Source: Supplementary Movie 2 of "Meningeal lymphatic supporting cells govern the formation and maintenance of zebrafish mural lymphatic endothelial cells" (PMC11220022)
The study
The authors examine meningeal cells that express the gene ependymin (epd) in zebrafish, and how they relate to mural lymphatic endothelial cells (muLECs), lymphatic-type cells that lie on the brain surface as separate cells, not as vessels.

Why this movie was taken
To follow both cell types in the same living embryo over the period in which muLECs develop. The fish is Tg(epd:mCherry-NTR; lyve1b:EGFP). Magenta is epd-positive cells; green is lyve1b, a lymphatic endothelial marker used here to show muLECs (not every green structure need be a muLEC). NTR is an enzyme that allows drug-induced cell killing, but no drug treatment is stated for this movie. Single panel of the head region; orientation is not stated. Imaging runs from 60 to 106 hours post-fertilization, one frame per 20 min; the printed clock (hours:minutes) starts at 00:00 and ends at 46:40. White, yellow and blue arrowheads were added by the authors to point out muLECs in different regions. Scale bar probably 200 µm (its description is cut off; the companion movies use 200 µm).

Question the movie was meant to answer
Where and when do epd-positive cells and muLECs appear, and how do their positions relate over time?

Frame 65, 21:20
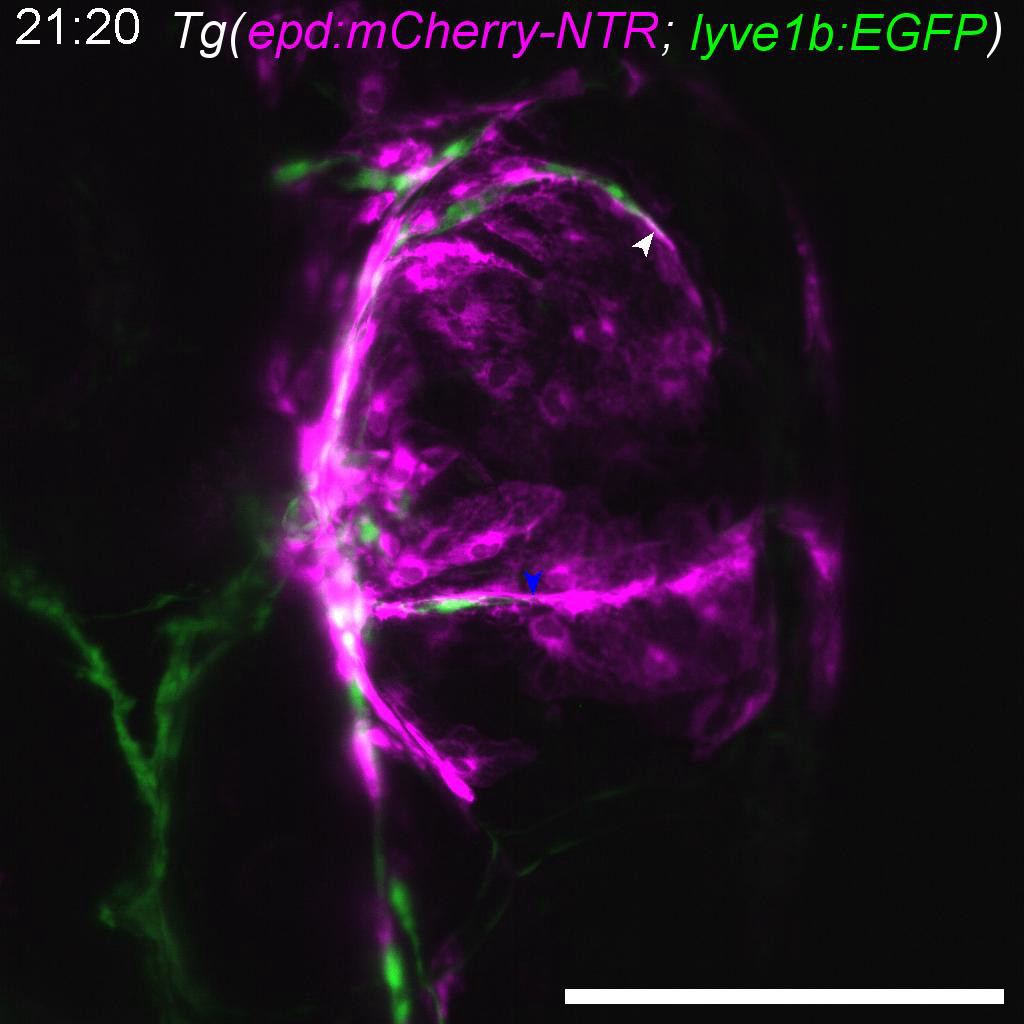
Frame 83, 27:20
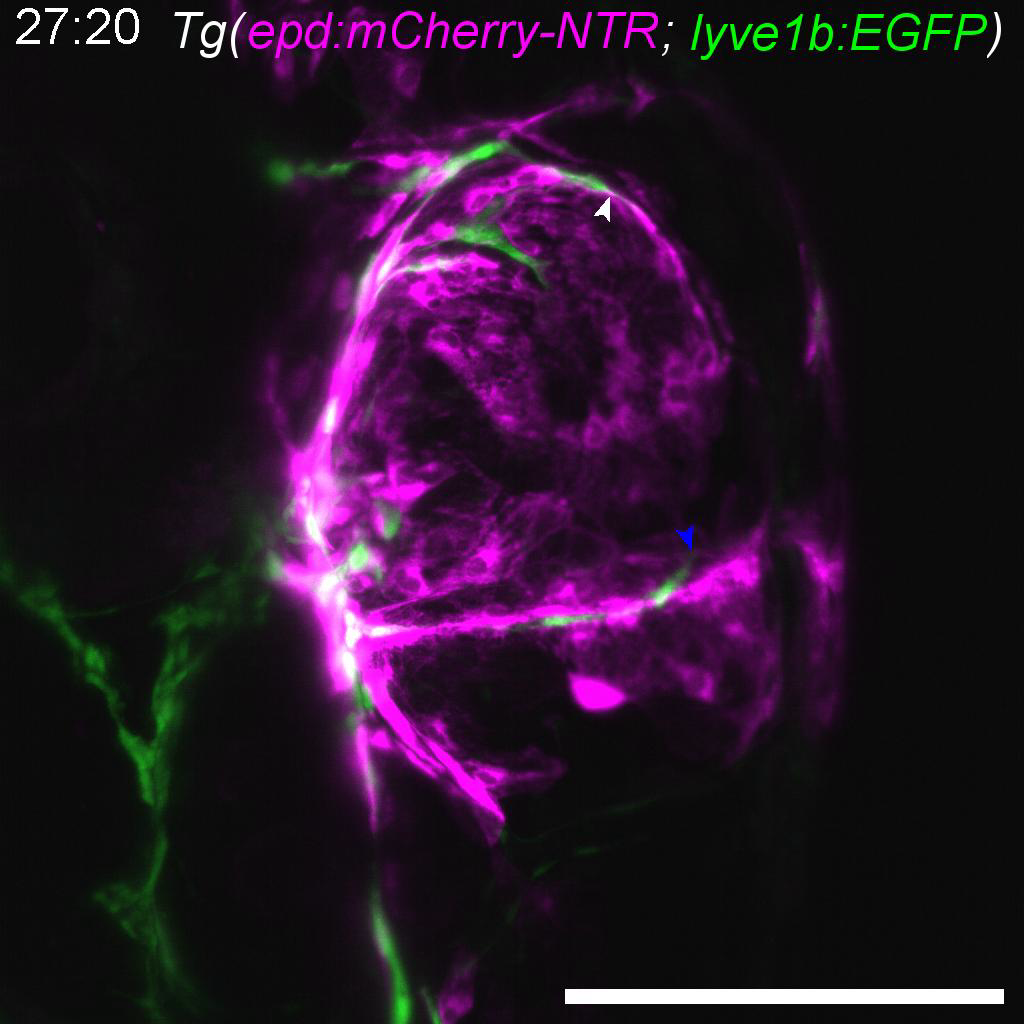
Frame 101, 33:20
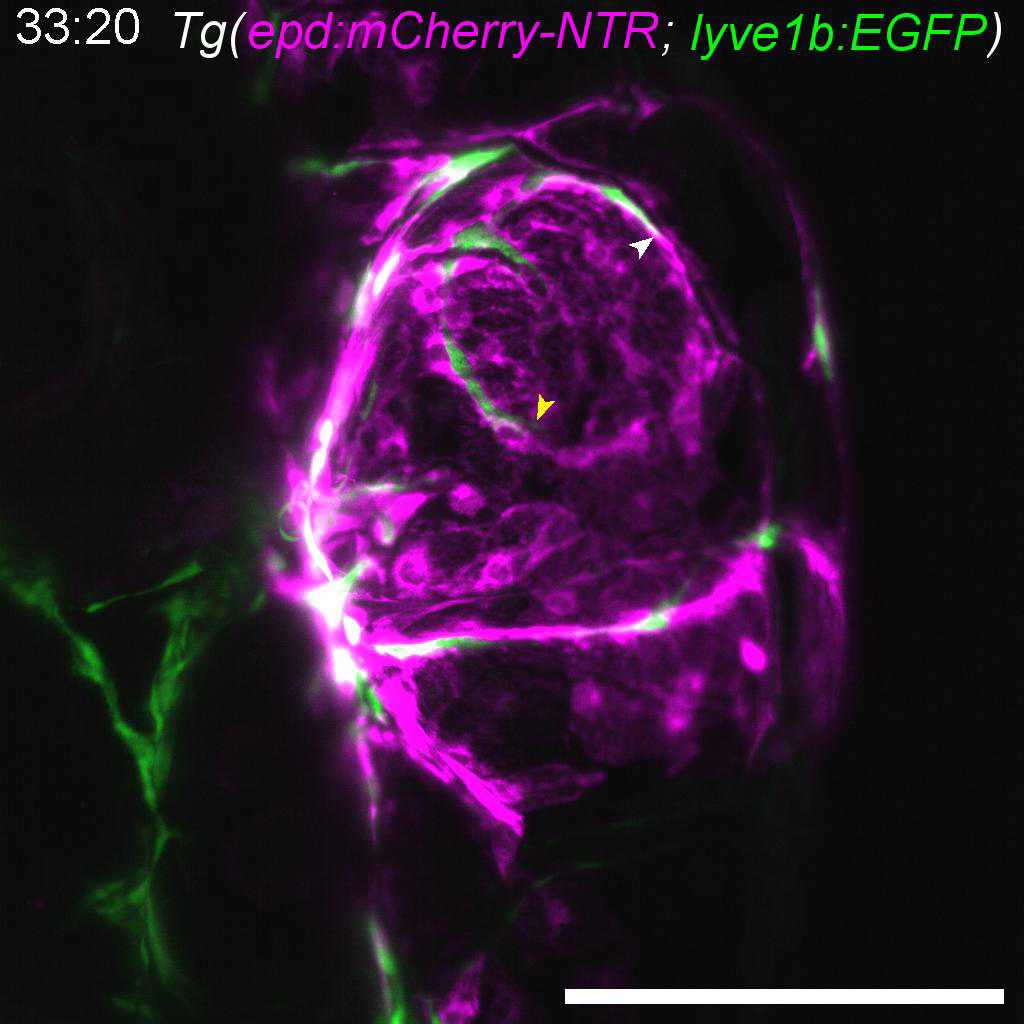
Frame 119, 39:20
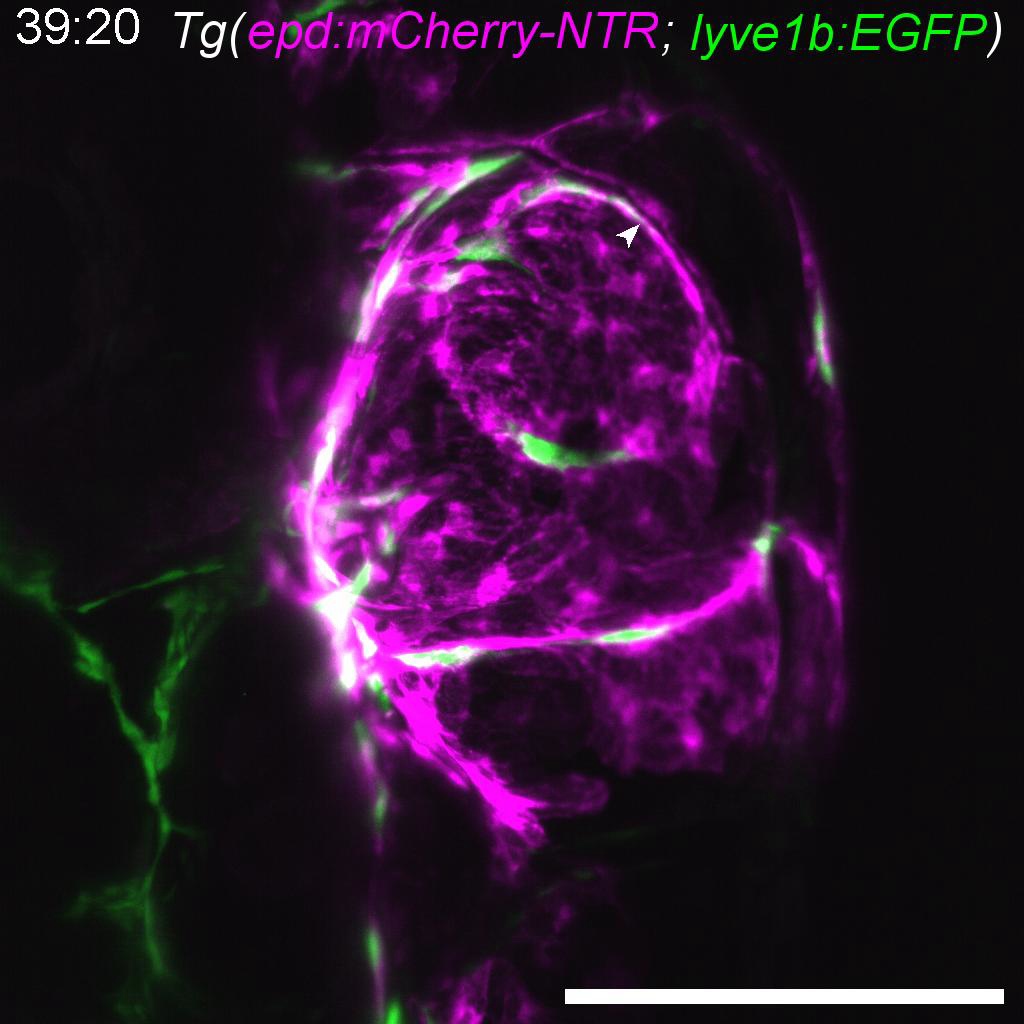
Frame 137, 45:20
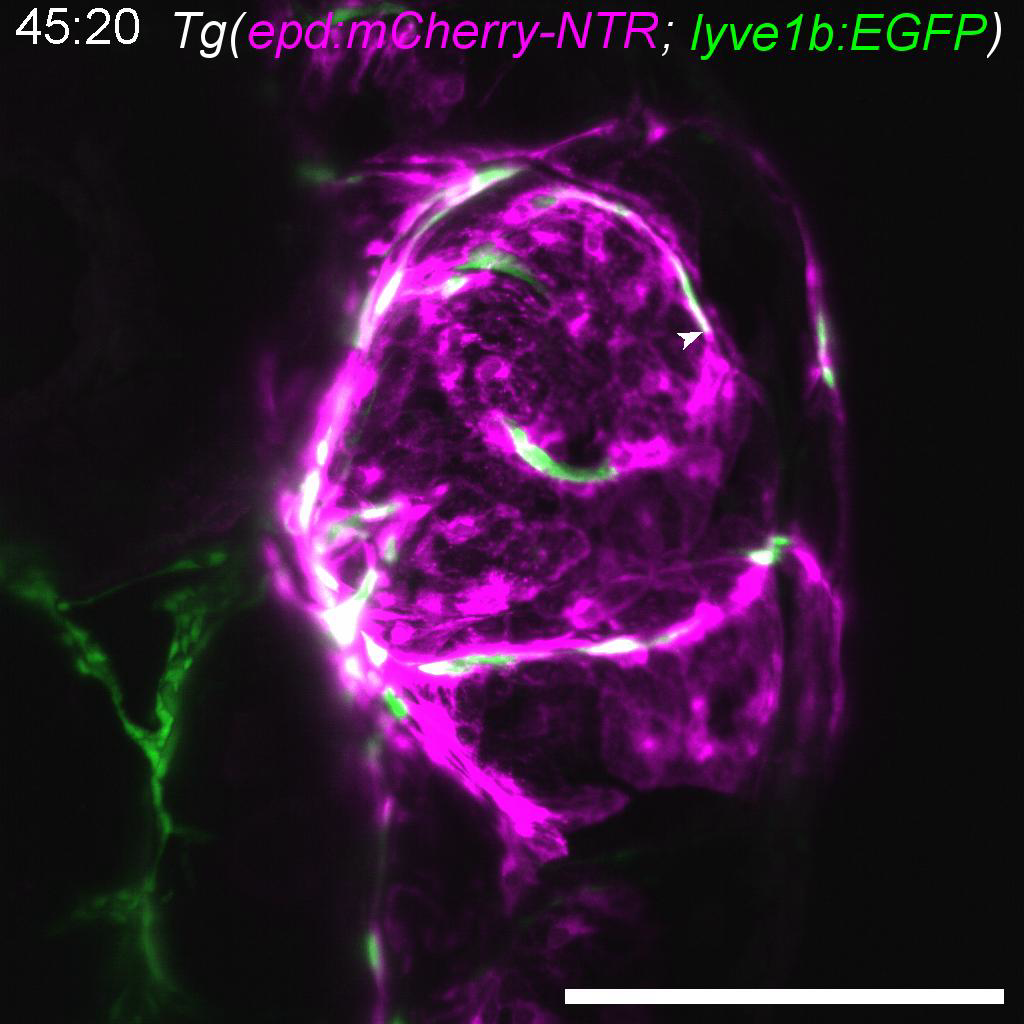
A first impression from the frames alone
MuLECs divide on their migration routes after leaving the brain edge. Seen: the band cell retracts, becomes a bright ball at 24:00 and two bodies separate from that place by 24:40. The tectal cell rounds at 41:40 and is two linked bodies at 42:00, well apart by 42:40. Known: sprouting from the choroidal plexus and later recruitment are described for muLECs. Inference: local division also supplies final muLECs, so reduced muLEC number after epd loss could reflect lost proliferation as well as lost migration.

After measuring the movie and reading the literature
Migrating brain lymphatic cells divide on their routes
In one zebrafish embryo, two lymphatic-type cells that had left their source vessel each balled up, split in two and stretched out again on the brain surface, and a third may have done so; division of these cells at this period had been reported before.

Mural lymphatic endothelial cells arise from the choroidal plexus and spread over the fish brain as single cells. The first reader proposed that some divide after leaving. Two limits come first: there is no nuclear label, so mitosis is inferred from shape, and there is one untreated embryo, so repeatability cannot be judged.

Of the three cells the authors mark, two split clearly. The first cell on the transverse band is alone from the lateral edge to mid-band. At 24:00 it loses its processes and becomes a ball, its length falling to 44 pixels; by 24:40 there are two bodies, which move apart. Plotted over time, its single track forks. The cell on the inner tectal contour is compact at 41:40, two bodies on a bridge at 42:00, and two separate bodies next. Neighbours keep their shape and no frame is repeated. Division is by far the best explanation.

The third, on the outer contour, swells at 42:20 and a leading body then advances. But several bright peaks already lay along that strand, so the trailing body may be a cell that was already there. Total signal also changes through the events because the display is saturated, so equal halves are only rough support.

The wider claim, that loss of epd cells reduces muLECs by blocking division, is untested. In the ablation movie almost no cells leave the plexus, which is enough to explain the loss, and the one that escapes becomes compact without a clear split. I recognised no clear split early in Movie 4, where crowding limits the view.

I found no mention of muLEC division in the paper's text, supplement or review file, and Fig. 4 and Supplementary Fig. 6 show fixed time points only. The last frame of Movie 2 nevertheless carries two arrowheads on routes where one cell had been tracked.

Division itself is known. Van Lessen and colleagues wrote that the sprouting cell divides and continues as leading and following cells. The 2024 Egfl7 study found PCNA at 3 dpf and EdU-labelled loop cells at 6 dpf. An older paper found tectal cells EdU-negative at 5 dpf and inferred arrival from elsewhere; a review repeats this. The splits seen here, at about 84 and 102 hpf, precede that stage, so the results need not conflict.

What is added is small: the time and place of two individual splits away from the plexus.

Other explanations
1. Two overlapping cells that separate. Band: about 3%; one isolated track and nothing else on the band. Tectal: about 6%; one bright core beforehand, but saturated. Outer contour: about 30%; several peaks were present before the swelling.
2. Transient rounding without division. Against: two lasting bodies in the band and tectal cells, marked by the authors at the end. About 1% for those two, about 5% for the outer contour.
3. Apoptosis. Against: both halves re-extend and persist. Below 1%.
4. Focus, drift or frame artefact. Against: local to one cell. Below 1%.
5. Recruitment. It does occur: another cell enters the tectal route. It cannot produce the forked band track. The share of cells from each source is unknown.

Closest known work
Nearest: PMC5457137 (van Lessen 2017, opened). Fig. 1B: from about 56 hpf the sprouting cell divides after initial sprouting, then leading and following cells migrate. Same event and cell type; earlier and near the source vessel.
PMC11252342 (Egfl7 2024, opened): progenitors sprout, proliferate and migrate; high PCNA at 3 dpf; EdU given at 56 hpf is found in loop cells at 6 dpf; reduced in mutants. Same conclusion by fixed markers.
PMC5423774 (Venero Galanternik 2017, opened): tectal cells EdU-negative at 5 dpf (n = 5), read as arriving from elsewhere; shown at a later stage than these splits.
PMC8067019 (review, opened): growth by recruitment, low proliferation.
PMC13565364 (review, opened): searched for division terms, no passage returned.
Left as new: the dates (about 84 and 102 hpf) and places (transverse band, inner tectal contour) of two individual splits.

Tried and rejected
My earlier claim of three dividing cells was narrowed to two: the arc profile shows several peaks on the outer contour before it swells. The search for compact bright objects recovered frames 73 and 126 but missed the outer-contour swelling and returned many steady compact cells, so it is no count, and its near silence in Movie 3 is not evidence of no division. Far-right contour and medial tip rejected as ambiguous. Movie 4 rounding not used because it accompanies ablation. A rate comparison with and without epd cells was dropped: too few cells leave the plexus in Movie 3.

